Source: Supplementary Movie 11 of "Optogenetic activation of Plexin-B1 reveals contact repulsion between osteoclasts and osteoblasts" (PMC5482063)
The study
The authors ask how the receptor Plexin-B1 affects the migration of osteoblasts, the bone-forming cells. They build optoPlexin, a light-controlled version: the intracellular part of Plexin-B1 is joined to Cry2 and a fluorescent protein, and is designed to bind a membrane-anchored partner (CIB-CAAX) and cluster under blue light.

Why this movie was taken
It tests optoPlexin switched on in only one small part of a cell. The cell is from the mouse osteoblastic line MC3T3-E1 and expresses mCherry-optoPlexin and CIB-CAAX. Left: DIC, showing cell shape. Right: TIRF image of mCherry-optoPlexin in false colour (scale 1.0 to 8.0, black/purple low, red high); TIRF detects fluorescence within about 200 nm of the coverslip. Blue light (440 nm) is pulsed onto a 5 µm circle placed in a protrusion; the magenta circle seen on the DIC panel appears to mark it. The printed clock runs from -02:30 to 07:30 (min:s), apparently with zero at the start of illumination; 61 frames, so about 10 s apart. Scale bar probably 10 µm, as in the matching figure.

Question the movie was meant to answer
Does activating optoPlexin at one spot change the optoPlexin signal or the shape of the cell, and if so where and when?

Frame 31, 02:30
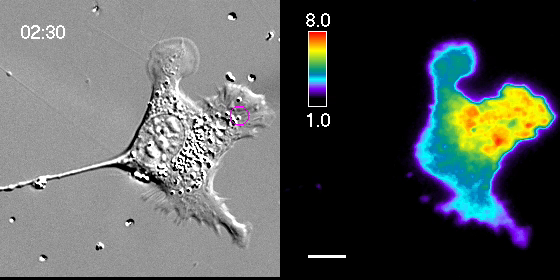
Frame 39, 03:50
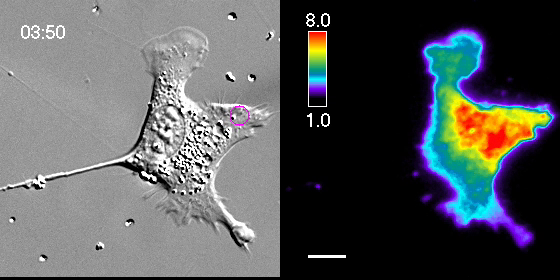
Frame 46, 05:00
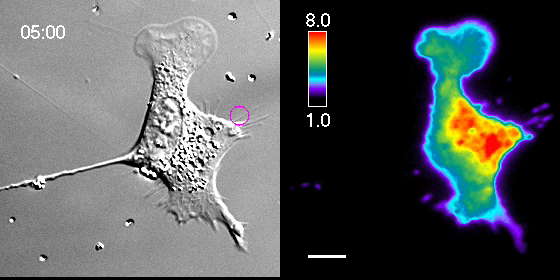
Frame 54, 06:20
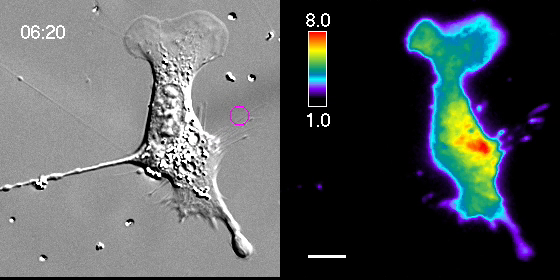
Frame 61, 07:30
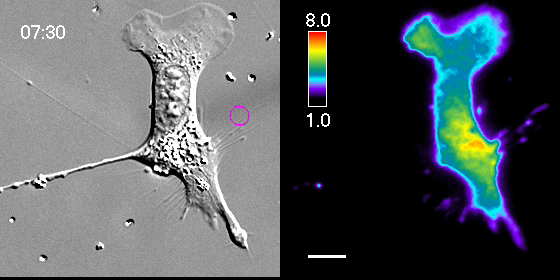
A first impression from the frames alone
The strongest optoPlexin patch barely moves on the glass while the lit lobe collapses toward it. Frames: a hotspot appears at about 02:20, several µm inward of the circle. It shifts by only about 1 to 2 µm until 05:00, while the lobe's upper side and tip retract 5 to 7 µm. Only then does it move a few µm inward with the margin. The notes record its location and persistence, but not this near immobility. A freely diffusing pool, or cortex compacted by retraction, should spread or travel with the edge. Inference: optoPlexin may be trapped as large Cry2 clusters, or on a closely adherent, substrate-coupled membrane patch. Display saturation hides its true peak.

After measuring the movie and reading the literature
Bright receptor patch stays put during lobe collapse
In one cell, the brightest patch of a light-controlled receptor stayed almost still on the glass for about two minutes while the lit lobe collapsed, as did some but not most other marks on the cell's underside, and what held it there was not tested.

What holds the patch cannot be decided from this movie: there is no membrane-only marker, no photobleaching test, and the patch is clipped on the display for much of the time. What can be decided is whether it stays still, and in this one cell it does.

Blue light on one lobe makes optoPlexin brighten through the lobe and its base. The strongest patch, 8.7 um from the light, then shifts 0.3 um between 02:20 and 04:20 and 1.7 um by 05:00, while the upper margin travels 7.1 um and the tip 5.8 um. Looser thresholds give 0.4-0.8 um for the first interval. The stage did not drift. Movement begins about 04:40 and continues another 4.3 um.

It is not alone, but it is stiller than most. I tracked small texture blocks across the cell with a method that recovered known synthetic shifts. During 02:20-04:20, 9 of 39 moved less than 0.6 um and 21 of 39 less than 1 um. Before light only 7 of 38 moved less than 1 um over two minutes. Thus part of the underside is comparatively still during the collapse, and this is not simply a permanently fixed pattern. The margin beside the patch also waits until about frame 50, whereas granular cytoplasm slides 2.2 um past it by 04:20. I infer, at even odds, that the lobe folds in from its top and tip while its base still sits on the glass, and that contact shapes the TIRF image.

Some measurements oppose this. The place was not specially bright before light and gains more than its surroundings. The patch starts to move slightly before the adjacent margin. Its contrast with a surrounding ring grows late, which retained Cry2 clusters could give; the paper shows clusters in other cells. A simple diffusion model failed at all three diffusion rates tried, but it lacks thickness and contact, so its failure does not prove trapping.

The full event appears in 0 of 4 other locally lit movies. Hotspots in Movies 13 and 20 stay within about 2 um for minutes, but at the circle; Movie 12's moves about 5 um. Movie 20 shows no light-induced coupling to paxillin, though fine-scale similarity is positive.

The paper shows this patch at 6 min in Fig. 4a but does not track it in the text or figures I opened. Surface shape imitating protein clusters is known. The stillness is real, of modest interest, and its mechanism is untested.

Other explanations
1) Trapped Cry2 clusters. For: paper shows light-induced clusters in COS-7, n=14 cells (Supp Fig 13; Fig 2d); core/ring contrast rises from 1.15 to about 1.5 late; patch stiller than 30 of 39 blocks. Against: no single clusters resolved, clipping and the approaching margin affect contrast, and the patch later moves 4.3 um. 0.2.
2) Adhesion-bound optoPlexin. For: paxillin rises around lit sites in the paper (Fig 9); fine-scale optoPlexin-paxillin correlation is positive, 0.20-0.47. Against: coarse correlation -0.18 to 0.16, and the fine-scale one falls after light onset (one cell). 0.1.
3) Free diffusion from the circle with edge conservation. Simulation at 3 D values (0.1, 0.5, 2 um2/s; assumed 300 s loss) keeps the peak at circle or tip to about frame 43, then sweeps it inward: 0 of 3 gives a still peak 8.7 um inward. The model lacks thickness, contact and separate cytosol/membrane pools, so this rejects only the simple model. 0.05.
4) Clipping makes a still plateau. Contributes; but 0.85-0.95 thresholds agree within 0.8 um and the unclipped hole is still. 0.05.
5) More receptor or thicker cytoplasm overhead. Granules leave while the patch stays; DIC-texture correlation -0.47 to 0.26. 0.1.

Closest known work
Nearest opened: PMC5482063 (source, opened). Same cell: local recruitment, clustering and retraction; Fig 4a shows the patch. Left as new: only the measured near-stillness of one patch for about 2 min.
PMC11217499 (opened): membrane topography can mimic clustering, so a membrane marker is needed. Same confound; different proteins and method.
PMC12113259 (opened): local optogenetic recruitment of RhoA activators with DIC/TIRF, cells retract or protrude. No still patch in passages read.
PMC5309899 (opened): CRY2/CIBN RhoA activator and local contraction. No patch tracking in passages read.
PMC5482817, PMC5601944 (abstracts only): Cry2 oligomerization and CIB binding.

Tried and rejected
Stage drift. Place already brightest before light: no, pre-light maximum is near (175,106). My earlier claim that other underside marks are equally still: narrowed after block tracking (9 of 39 <0.6 um). Simple diffusion. Threshold choice. Light-induced coupling to paxillin: not seen in Movie 20. First tracking script crashed and first simulation gave no output; rerun in checks. In a check, Movie 12 tracking after about frame 58 is invalid because it locks on the colour bar, and is not used.

